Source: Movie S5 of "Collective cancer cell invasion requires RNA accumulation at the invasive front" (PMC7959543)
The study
The authors embed multicellular spheroids of human MDA-MB-231 breast cancer cells in Matrigel, film their behaviour, and test how the surrounding matrix, integrins and the position of certain RNAs relate to invasion.

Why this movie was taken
It is the control for a companion movie with an integrin-β1-blocking antibody, filmed to choose an antibody exposure time for later RNA imaging. Cells stably express Citrine-CAAX, a membrane-targeted fluorescent protein (shown in white) that outlines cells and thin extensions. Spheroids were kept in Matrigel with regular serum for about 4 h, then in low serum for about 8 h, before control antibody was added. Two fields are shown side by side without labels; the legend describes one treatment, so both are presumably control-antibody spheroids. Each frame is a confocal maximum projection, one every 15 min. The clock (hours:minutes) runs from 00:45 to 19:00; filming began about 45 min after antibody addition. Scale bars 50 µm.

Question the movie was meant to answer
How do the spheroids and their extensions behave over time in the presence of control antibody?

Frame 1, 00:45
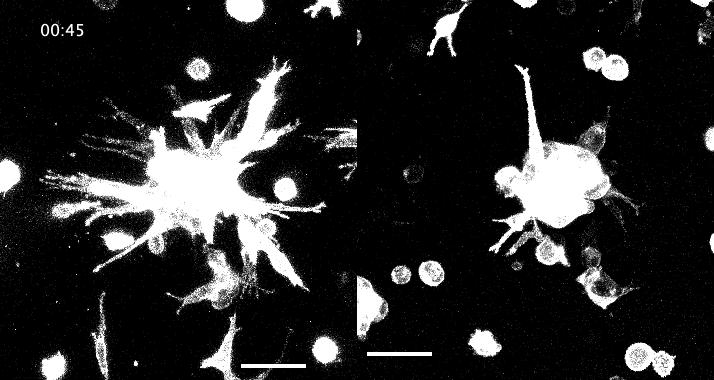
These are clusters of MDA-MB-231 cells, a mesenchymal-like breast cancer line, embedded in Matrigel, a basement-membrane gel rich in laminin and collagen IV. Known from other work, such cells invade by pushing actin-driven protrusions into the matrix, anchoring them through integrins (many containing the β1 subunit) and pulling the cell body forward by actomyosin contraction; microtubules support long extensions and carry certain RNAs to their tips. The companion movie blocks β1. Here the control antibody should leave adhesion intact, so this movie shows how protrusions behave over the same hours without the block.

Invasion is already under way, after roughly 12 h in the gel and 45 min with antibody. Citrine-CAAX outlines one spheroid with extensions radiating in nearly every direction, some reaching about 80 µm from the core. Several end in forked, finely branched tips, as expected of leading ends probing matrix. Thick arms probably contain cell bodies or several cells, but saturated signal in the projection hides their borders. The other spheroid is more compact, with one long, slender extension of about 65 µm and a few short ones, so the starting invasiveness differs between clusters. Among the scattered single cells, some are spindle-shaped or branched and others round, perhaps poorly attached, dividing or dying; one frame cannot distinguish these.

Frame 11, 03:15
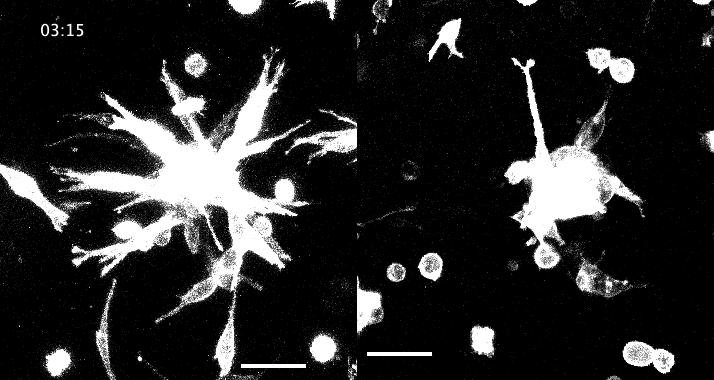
Cells of the spheroid that was already invasive keep sending new leading ends into the matrix while withdrawing others, so invasion under control antibody is continuous turnover rather than uniform outward growth. On its upper left, a short stub becomes a thick, forked arm about 50 µm farther out, running along faint processes already there. A cell body has probably moved up behind its own protrusion or along a track opened by another, although the projection could overlay different depths. At lower left, a thin process first lengthens, then thickens and splits into several tips, again protrusion before bulk. A right-hand process instead lengthens by over 10 µm until about 02:15 and then draws back, while a lower-right one shortens, perhaps because anchorage failed or contraction won.

The compact spheroid's long extension moves its tip only about 6 µm and re-forks it, yet its exposed shaft lengthens from about 62 to 76 µm, so the spheroid body has partly drawn away from a tip that holds. Its lower-left processes retract, whereas an upper cell elongates.

A round cell left of the first spheroid becomes a branched spindle, so round shape need not mean death.

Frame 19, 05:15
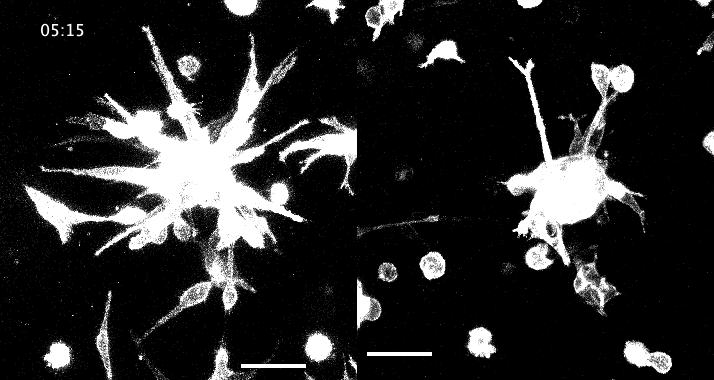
A cell below the invasive spheroid divides in the matrix, so proliferation and invasion proceed together under control antibody. The elongated cell is rounded by 03:45, is replaced by two bodies by 04:15, and these move apart along a thin strand: one toward the spheroid, the other away. The strand may be a retraction fibre or matrix-anchored process that guides respreading. A cell in the upper-left arm also rounds, perhaps for mitosis, but saturation hides whether it divides. A separate spindle cell lying across the upper extension contracts into a compact body and leaves a tuft of fine fibres, so it rounds while parts of its edge stay attached.

Protrusion turnover continues. The upper extension gains about 30 µm, the upper-right arm resolves into narrower processes, and the forked lower-left arm withdraws its outer branches. A spindle cell at left sends a process to that arm late in the interval, apparently making contact, although depth is lost in projection.

The compact spheroid's long extension keeps its forked tip almost in place while its shaft lengthens slightly, to about 84 µm, consistent with stable anchorage as the body recedes. Beside it, another process meets a formerly round neighbour, which elongates toward it, and a new branched process emerges.

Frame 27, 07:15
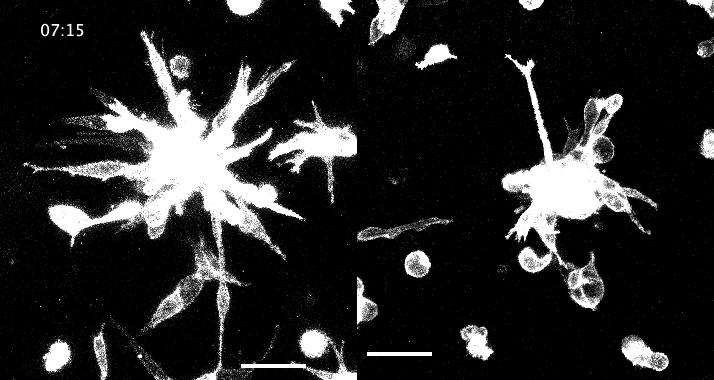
Cells below the invasive spheroid now leave it in a stream, one following another into the matrix. Between about 06:00 and 07:00, a body with a dark, probably nuclear, centre travels roughly 30 µm from the spheroid side into the base of the lower-left spindle. Its frayed rear separates from the spheroid, so adhesion or tension there has probably yielded while the front holds. Beside it, the daughter nearer the spheroid respreads as a slim spindle along the strand, and by 07:00 another swelling enters that strand from the spheroid, favouring shared-track use.

Turnover continues: the right-hand arm shortens late as a pointed process grows at lower right. The far-left spindle rounds while keeping its link to the arm, perhaps entering mitosis or losing adhesion.

The compact spheroid's long extension holds its length and fork, yet the adjacent two-cell arm draws inward, so anchorage differs between neighbouring extensions. To its left, a spindle cell's process first retracts, then its body advances.

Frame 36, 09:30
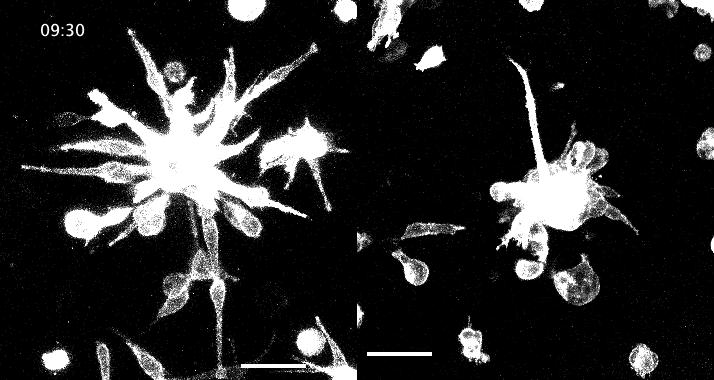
Cell bodies of the invasive spheroid advance along processes already laid into the matrix, strengthening the protrusion-before-bulk reading. On its left, only faint thin processes occupy the gap at 07:15; a blunt body emerges into them around 08:00 and fills them as a spindle by 08:45. Below, another body descends the strand behind the daughter cell, which barely moves, while the lower-left spindle shortens into two swellings. The upper-right arm separates into two processes, one lengthening about 20 µm.

Other fronts fail: a pointed lower-right cell loses its leading process and becomes a club, probably as contraction exceeds anchorage. The rounded far-left cell is drawn about 12 µm inward without visibly dividing, favouring weakened adhesion over mitosis.

The compact spheroid mostly retracts. Its two-cell arm collapses into rounded bodies, right-hand processes shorten and the link to the large lower neighbour disappears. Its long extension nonetheless persists, and a nearby round cell extends a process late, so the surrounding matrix still permits protrusion.

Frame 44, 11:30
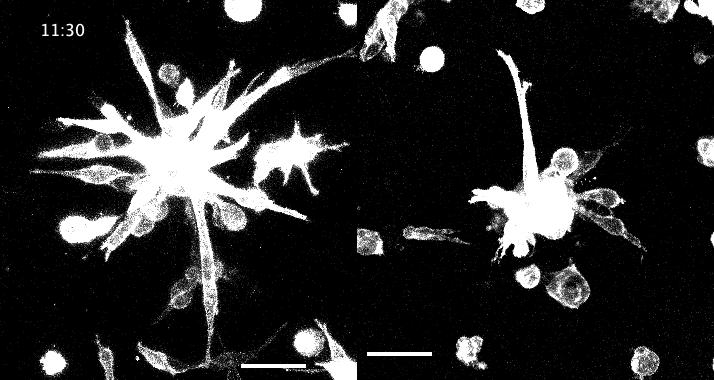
Cells of the invasive spheroid move their bodies outward inside processes that are already anchored. The lower of the left-hand spindles carries its body about 15 µm outward while its tip slips slightly back and its rear thins, suggesting that traction at the front and contraction behind move the bulk. The upper-right arm lengthens by at least 30 µm as its swelling follows. Below, the daughter cell and the body behind it become one slender column in projection, and a separate cell's new process reaches its tip.

The fibre-tufted cell that began as a separate spindle above the spheroid, and later overlapped its edge, stands clear again by 10:15, so this is not a spheroid cell detaching. The upper-left fork shortens one branch while the other grows.

The compact spheroid recovers from its earlier retraction: a rounded cell on its left respreads into branched processes, and slender processes extend on the right. Its body shifts about 17 µm, away from the long extension and toward the left-hand processes, which probably help to pull it. The extension's tip moves only slightly outward, so its shaft is drawn out from about 83 to 99 µm. Nearby, a teardrop cell moves roughly 40 µm along its own tail until it overlaps a body at the field's edge, and a spiky single cell becomes spherical late.

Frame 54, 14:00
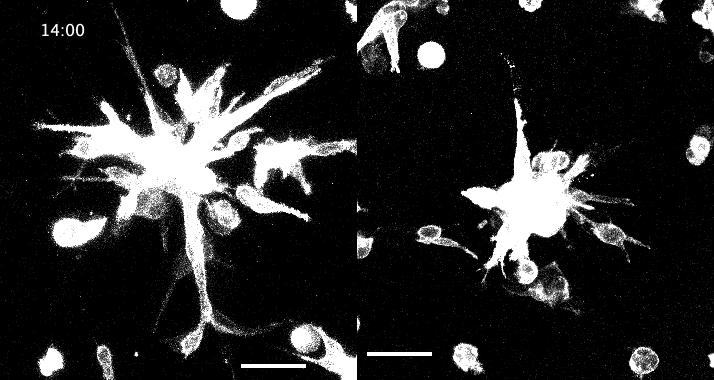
Anchored fronts now fail in both spheroids. The compact spheroid's long extension, its tip held for more than 11 hours while its shaft was drawn out by about half, keeps hold until 12:15. It then loses about 20 µm within 15 minutes and about 35 µm by 14:00. A fast recoil followed by slow shortening suggests that a shaft under tension lost most of its anchorage; the beaded trail is probably membrane or retraction fibres still stuck to matrix. The invasive spheroid's upper extension also draws its bulk back, leaving a fine fibre, and its lower-left arm retracts.

Proliferation continues alongside. The lower left-hand spindle is round at 12:15–12:30 with its process thinned to a beaded thread, then shows two lobes with separate dark, probably nuclear, centres by 13:00 as the thread thickens again. It has very probably divided, and one daughter seems to re-enter the old process. A round cell atop the compact spheroid also becomes two-lobed, with two dark centres.

Invasion persists locally: the lower-right arm keeps its tip fixed while its rear narrows to thin strands, nearly freeing a spindle cell. Below, the neighbouring cell draws its body to the column's tip. The compact cell above the spheroid elongates and overlaps it again in projection.

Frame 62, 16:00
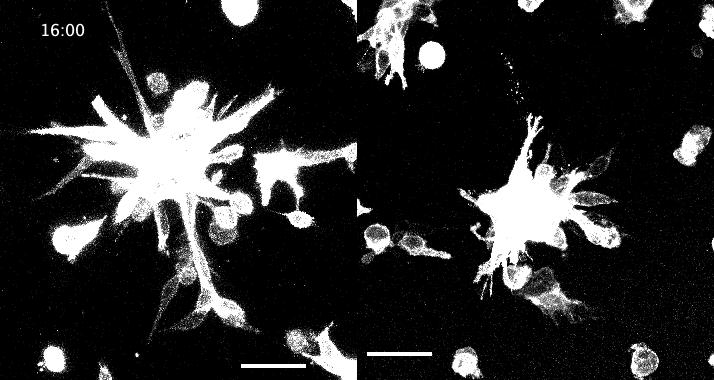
A cell now breaks out of the invasive spheroid at its lower right, completing the near-release seen at 14:00. The spindle, tethered only by thin strands, constricts at 14:15 and by 14:45 has resolved into an outer cell and an inner body that regains a broader link to the spheroid. No second body is seen crossing the gap beforehand, so either two cells already lay in line or the spindle divided while elongated, as more than 25% of MDA-MB-231 cells do in 3D collagen [PMC4872764]; without a chromatin marker this stays open. The outer cell keeps its tip anchored as its rear draws in to a fine fibre, then compacts next to a process from the neighbouring cluster.

Contraction wins elsewhere: the upper-right arm shortens steadily by about 45 µm while its base thickens. Below, the column instead advances sideways: a process thickens along a fine arc already reaching from its tip, and a body bulges into it by 16:00, again protrusion before bulk. A new process grows at left.

The compact spheroid's former long extension retracts further until 15:00, then forks anew and regains nearly 20 µm. Its membrane beads stay behind, supporting matrix attachment. A right-hand spindle rounds at 15:15–15:30 as an arm from the spheroid reaches it, then draws inward; mitosis is possible but unresolved. Neighbouring slender processes broaden into spindles, probably as cell bodies enter them.

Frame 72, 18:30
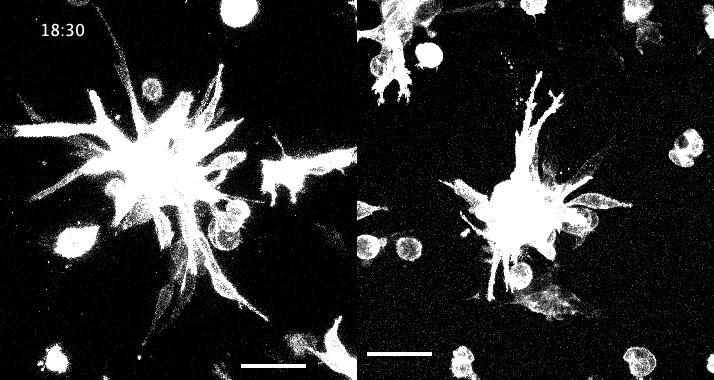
Protrusion outlives retraction: the compact spheroid's former long extension regrows under control antibody. Its re-forked tip advances about 35 µm between 16:00 and 18:30 while the shaft thickens and a second branch splays out. It grows beside, rather than exactly along, the beads left behind, so re-use of the old track is possible but unproven. A neighbouring right-hand spindle advances as a club-shaped process draws back.

In the invasive spheroid, the upper-left arm extends by 17:15 and then fills out, again protrusion before bulk, while the upper-right arm keeps shortening as a slender process lengthens beside it. The lower column comes apart: its blunt end withdraws into finger-like processes, and a spindle cell separates alongside, its leading tip extended into the matrix. The escaped lower-right cell migrates on: from about 16:45 it stretches away from the spheroid with a thin tail behind it, and though it fades, probably by leaving the imaged depth, its faint outline lies about 30 µm farther out by 18:30. A thin process later reaches from the spheroid toward the neighbouring cluster.

A spindle cell left of the compact spheroid rounds without visibly dividing.

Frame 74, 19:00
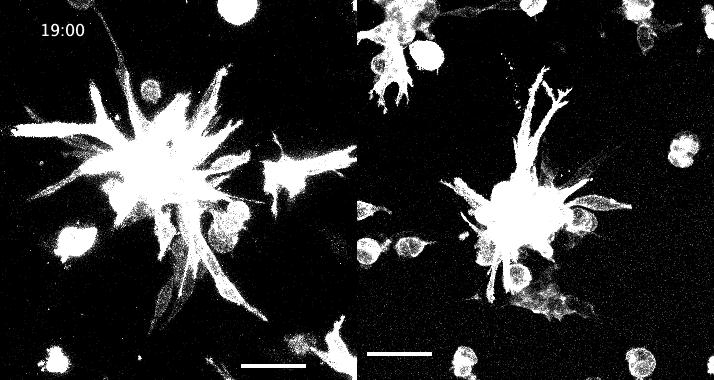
Protrusion and retraction are still in balance when filming ends, with no general halt or collapse under control antibody. The cell that rounded left of the compact spheroid becomes oval and sends a pointed process toward the spheroid by 19:00. Its rounding was therefore reversible, which fits temporary loss of spread adhesion better than death or division. The single cell above, spherical and undivided since about 11:30, also becomes pear-shaped toward the neighbouring cluster; more than six hours of rounding is too long for an ordinary mitosis.

The compact spheroid's regrown extension advances only a few micrometres, but its two branches separate and one re-forks, so actin-driven probing probably continues at both tips. Low on its left side a rounded cell body bulges out.

In the invasive spheroid, a short process underneath sharpens and lengthens by nearly 10 µm, and the gap between two upper-right strands fills, perhaps as a cell body enters. The outer spindle below holds its tip, while a faint neighbour draws its tip back. The rounded cells at lower right lose distinct borders, through closer packing or overlap in projection.

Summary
MDA-MB-231 cells invade Matrigel by repeated protrusion, anchorage and contraction. Known from other work, actin drives protrusion, integrins grip the matrix and actomyosin pulls the body. Citrine-CAAX shows only the resulting shapes. At 00:45 one spheroid already radiates branched extensions; the other is compact, with one long process. In the first, fronts turn over throughout. Thin processes often precede cell bodies, as on its left at 07:15–08:45. A cell below divides at about 03:45–04:15 and a left-hand spindle very probably at 12:15–13:00. Others move outward in line by 07:15, and a lower-right cell breaks out by 14:45 and migrates on as it fades, probably out of the imaged depth.

The compact spheroid partly retracts by 09:30 and re-extends by 11:30. Its body shifts by about 40 µm over the movie. Its long process holds its tip while the shaft is drawn out from about 62 µm to 99 µm by 11:30, lets go after 12:15, shortens until 15:00, then forks and regrows as two branches by 18:30–19:00. The balance between anchorage and contraction therefore probably varies between neighbouring extensions and over time, and losing one front does not end invasion.

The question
With control antibody, both spheroids keep protruding until 19:00, while individual extensions grow, branch, hold, retract and sometimes regrow. In the companion movie with blocking antibody, the projected area of thin processes falls to about a third of its start by 09:30 and below a fifth by 19:00 in both spheroids. Here it is near or above its start at both times. Two dissimilar spheroids per treatment, saturated cores and projected depth make these numbers approximate and prevent reliable counts or net invasion rates. Because extensions also retract without the block, single retractions in the companion movie would not prove an antibody effect; the sustained, general loss is what differs. The pair suggests that exposures of several hours separate the treatments, but without an antibody-free comparison it cannot show that control antibody is inert.

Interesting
1. The compact spheroid's retracting process leaves membrane beads, still present at 19:00. They could be adhesive remnants or migrasomes, which form on integrin-rich sites of retraction fibres [PMC10397319], and might mark a path. Deposition is fairly certain, but their identity and function are not. Label integrin β1 and tetraspanin-4, use electron microscopy, and test whether ablating the beads alters regrowth.

2. That process keeps its tip for over 11 hours while the spheroid body draws away from it, and a neighbouring arm collapses by 09:30. It then recoils about 20 µm within 15 minutes. Rising tension on one strong anchorage would fit, but force is not measured. Image paxillin, microtubules and matrix displacement together, and cut or relax single extensions.

3. The cell dividing below the invasive spheroid separates along a thin strand, and one daughter respreads along it; the left-hand spindle likewise keeps a beaded thread that refills after division. In other cells, retraction fibres carry memory of interphase shape through mitosis [PMC7614879], so retained fibres could do so here. Division is likely, guidance uncertain from two cases. Label chromatin, actin and matrix, score many divisions against the pre-mitotic axis, and ablate strands at rounding.

